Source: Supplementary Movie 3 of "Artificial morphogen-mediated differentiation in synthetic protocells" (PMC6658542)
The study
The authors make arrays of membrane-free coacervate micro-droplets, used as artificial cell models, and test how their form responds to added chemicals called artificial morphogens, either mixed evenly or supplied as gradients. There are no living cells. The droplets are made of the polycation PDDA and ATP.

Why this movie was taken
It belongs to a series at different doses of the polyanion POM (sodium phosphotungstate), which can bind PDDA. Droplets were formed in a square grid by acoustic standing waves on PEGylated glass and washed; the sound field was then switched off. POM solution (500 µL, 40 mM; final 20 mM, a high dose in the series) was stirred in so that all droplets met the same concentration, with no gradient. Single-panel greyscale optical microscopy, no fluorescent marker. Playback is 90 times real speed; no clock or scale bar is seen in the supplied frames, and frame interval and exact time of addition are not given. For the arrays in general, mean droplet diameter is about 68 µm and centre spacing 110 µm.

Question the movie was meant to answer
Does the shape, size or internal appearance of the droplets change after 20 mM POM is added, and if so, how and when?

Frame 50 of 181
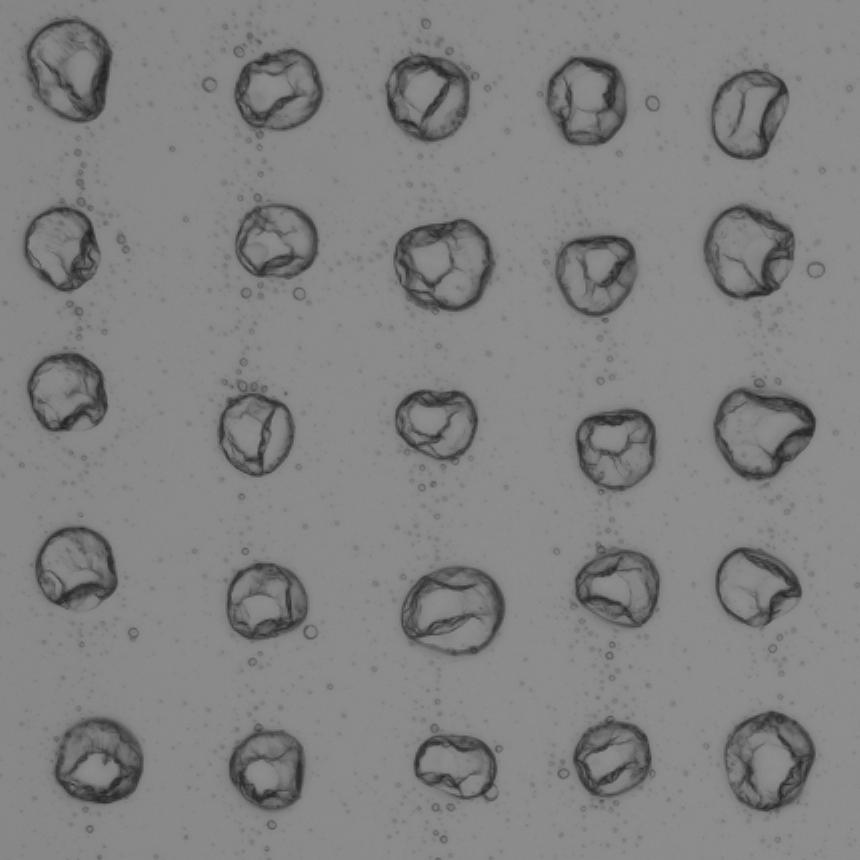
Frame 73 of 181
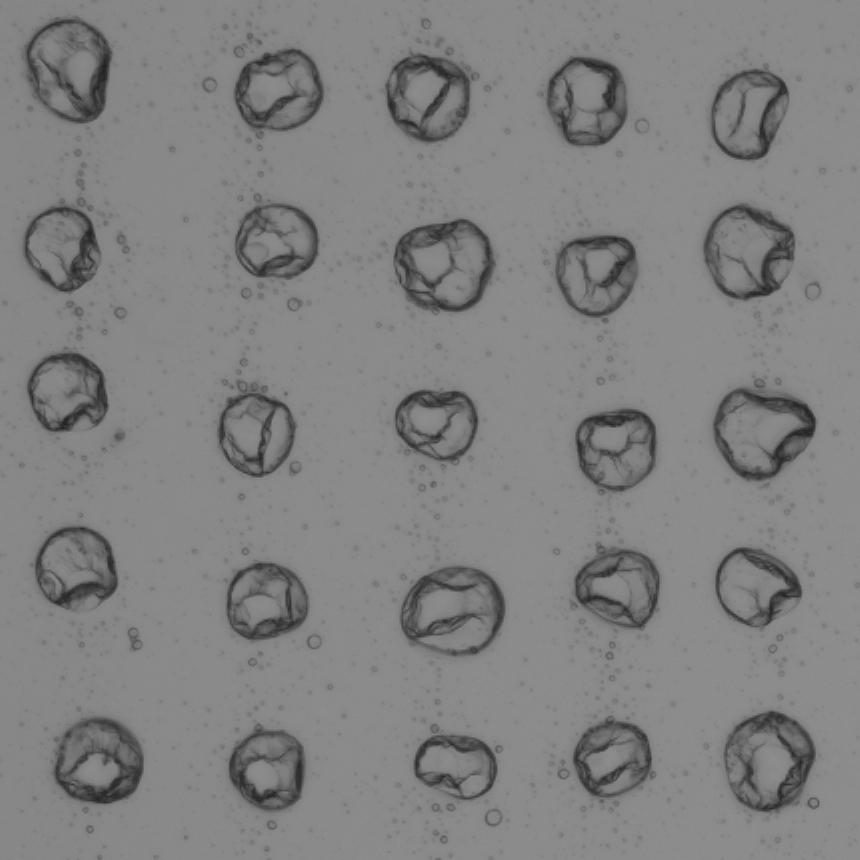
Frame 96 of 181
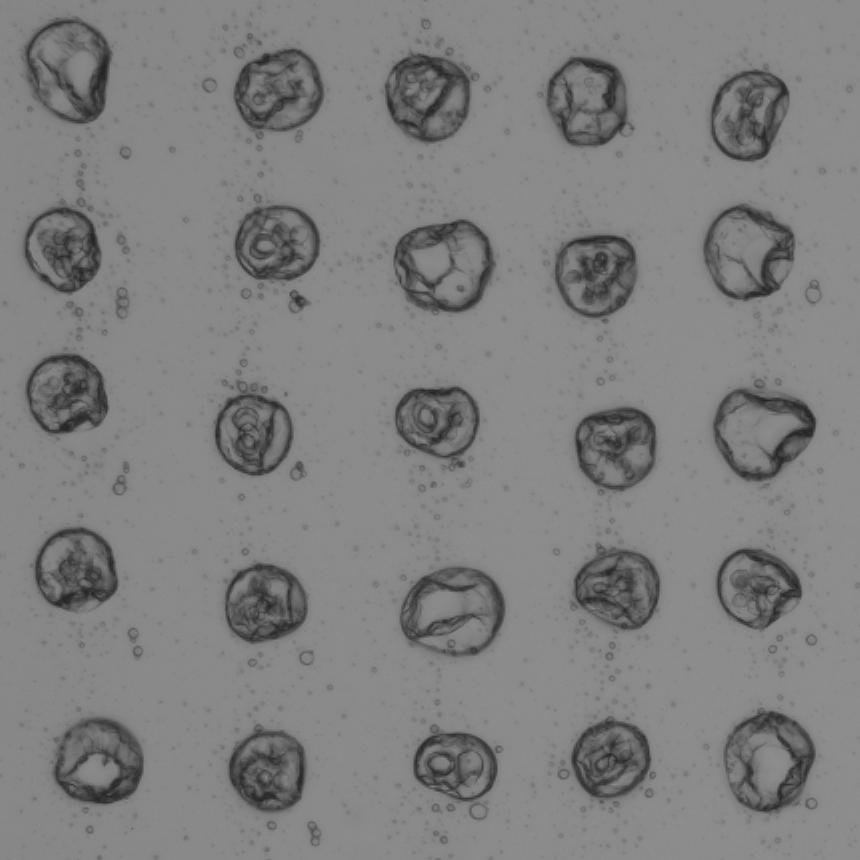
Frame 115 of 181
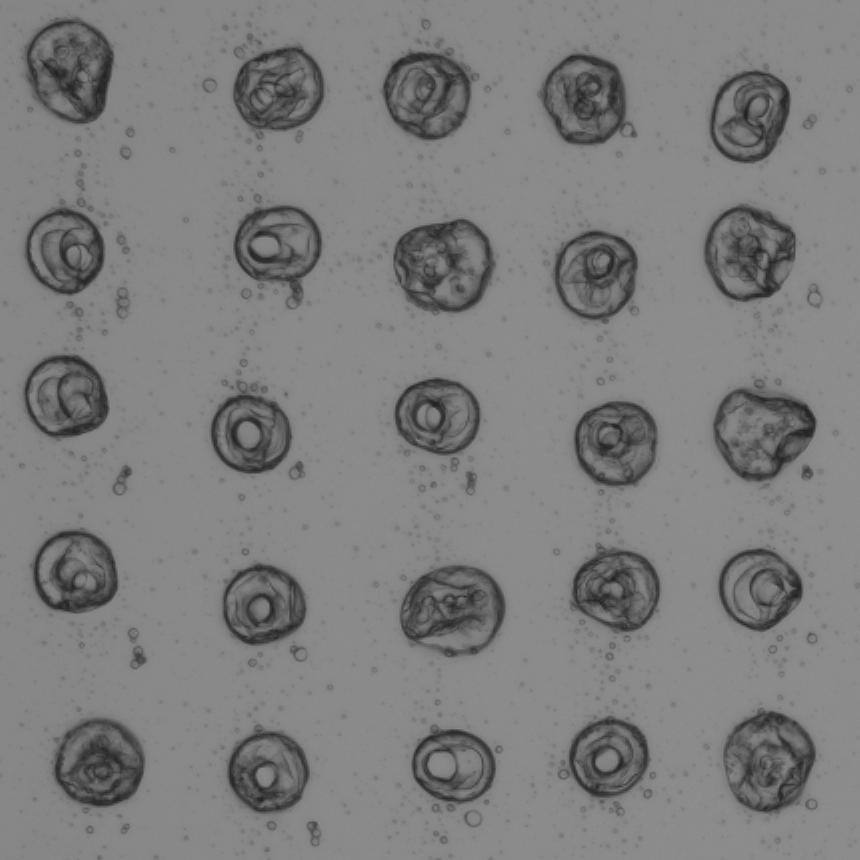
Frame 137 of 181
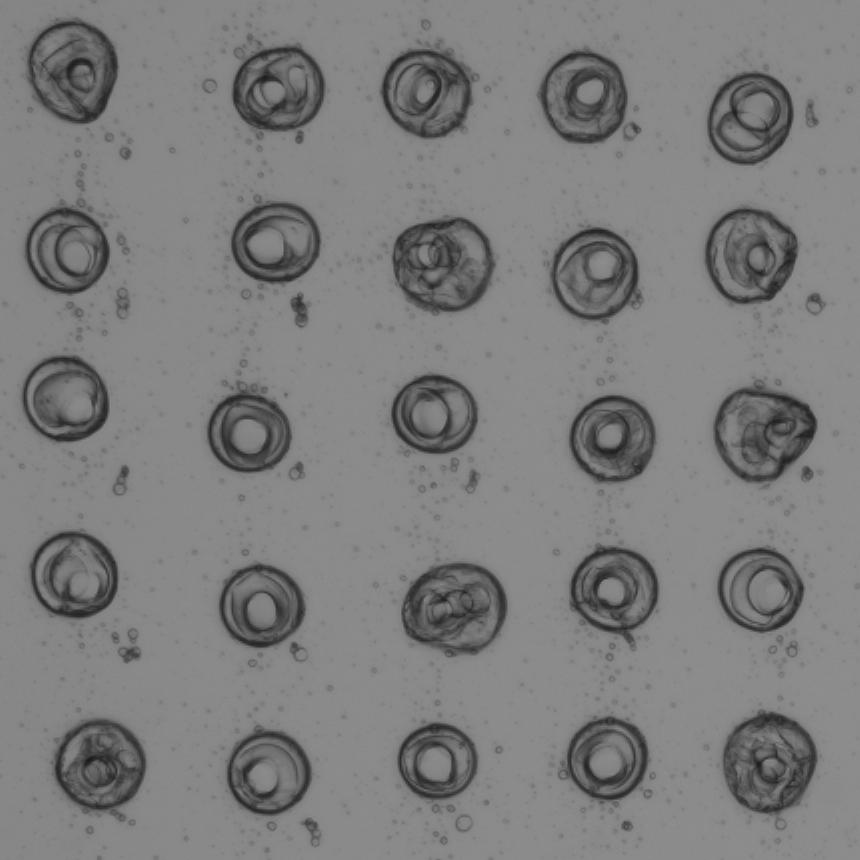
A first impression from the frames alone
Late satellites collect into a second lattice, offset from the droplet grid. Seen: small rings drift in and pile up as short stacks at similar places relative to many droplets. In the close-up, four stacks form a near-square with about the same spacing as the droplets, displaced by roughly a quarter of a spacing along each axis. Later rings join existing stacks (for example near frames 129 and 160) without visible fusion. The notes mention clustering and a weak current but not this regularity. Inference: a uniform current would not by itself choose periodic stopping points. A weak residual or shifted acoustic field, periodic eddies behind the droplets, or chemically driven flow around each droplet could. Any of these would mean the field is less force-free than assumed.

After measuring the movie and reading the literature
Late sinking rings settle on a shifted grid
In one movie, small ring-shaped droplets sank between the large ones and settled in 21 of 25 grid cells at nearly the same off-centre spot, about a quarter of a spacing away in both directions, which suggests, but does not prove, that a sound field described as switched off was still acting.

Whether the sound was on cannot be seen in this movie. The Methods say it was off, and I found no restoring force on rings once they lay on the glass. What can be seen is the pattern, and it is strong.

Large coacervate droplets had been stuck to glass at the nodes of a standing sound wave. From about three minutes after 20 mM POM was stirred in, small rings appeared between them. With everything present after mixing removed, newcomers occupied 21 of 25 cells at nearly the same spot, about 31 um down and 25 um right of the lattice points, a quarter of a spacing each way. Using only one first-tracked position per cell (n = 21), coherence was 0.83 and 0.96, never matched together in 50,000 random or 10,000 within-cell random sets. Some rings visibly came into focus and joined others without fusing. A cruder detector gave weaker order, and very early counts are too small.

If each droplet made its own wake or chemical flow, its stack should follow that droplet's irregular position. Four of four regression slopes were near 0, where 1 was expected. The stacks follow a common grid with the droplets' pitch. A standing acoustic field with displaced nodes would do this, and I give it about 0.65. Order formed earlier and carried down by sinking is the main alternative; it needs to survive vigorous stirring. Late vesicle movements are mixed evidence: five of seven matched movers ended clearly nearer their stack site, but a second matching gave three of ten negative directions, with probable mismatches. Stacks did not move in step from frame to frame.

The pattern was found in 0 of 3 other movies measured. Movies 1 and 4 had smaller newcomers without order over five minutes; Movie 2 had none, so it is no test of order. The claim is therefore limited to this single run.

The paper pictures stacks beside droplets in Supplementary Fig. 7 without comment. Supplementary Fig. 8 gives only transformation times. The nearest paper opened, PMC5059748, shows node trapping of the same material; a second displaced grid was not found in the passages read. This is a new instance of a familiar effect, useful mainly as a warning that this run may not have been force-free. Repeating it with transducers disconnected and tracer beads added would decide.

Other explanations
(1) Eddies or wakes behind droplets in a weak current, about 0.10: explains a one-sided offset, but predicts stacks tied to their own irregular droplet; four of four slopes are near 0, not 1. (2) Chemical or osmotic flow around each reswelling droplet, about 0.05: same failed prediction, and symmetry favours phase 0 or 0.5, not a quarter. (3) Rings ordered earlier, higher in the liquid or at an upper surface, then displaced together and sinking, about 0.12: fits pitch and offset with the sound off, and fits the lack of a restoring force on the glass; it must survive vigorous stirring and half-volume replacement, which seems unlikely but was not tested. (4) Acoustic streaming instead of radiation force: included in the leading 0.65. (5) Debris or detection bias, about 0.01: sites were empty in the reference, and both nulls used the same free area. Unknown: the remaining 0.07.

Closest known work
Nearest paper opened: PMC5059748 (selected passages only; Nat Commun 2016). Same: acoustic node trapping of PDDA/ATP coacervate at 6.76/6.78 MHz, 10 V, with droplets pinned for at least 12 h after the field is off. Left as new: a second set of late rings on a grid of equal pitch displaced by a quarter period, in a run described as field-free; not found in the passages read. PMC6658542: source paper, opened, pictures some stacks in one row only. PMC6235394 (abstract only): temperature and salinity shift a device's resonance; relevant to a possible cause, not shown here. PMC5539529 (abstract only): radiation force and streaming in standing waves. Six searches, not exhaustive.

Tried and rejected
Synchronous motion of stacks: pairwise step correlation about 0.02 on each axis, 146 pairs each. Restoring force after landing: intervals include 0; y displacement reaches about 100 px2 at 40-60 frames. Fast jumps toward nodes: mixed with jitter and multi-ring rearrangement, output cut off, not used. Pitch change as evidence of altered sound speed: differences of about +1.4% and -1.2%, opposite in sign and within about two standard errors. Slow drift of the row phase from 0.18 (n = 6) to 0.29 (n = 20) in a check: may be real, too few early objects to claim. Corrected from the first draft: an unsupported remark about 20 cells was removed; the search count is six, not seven.

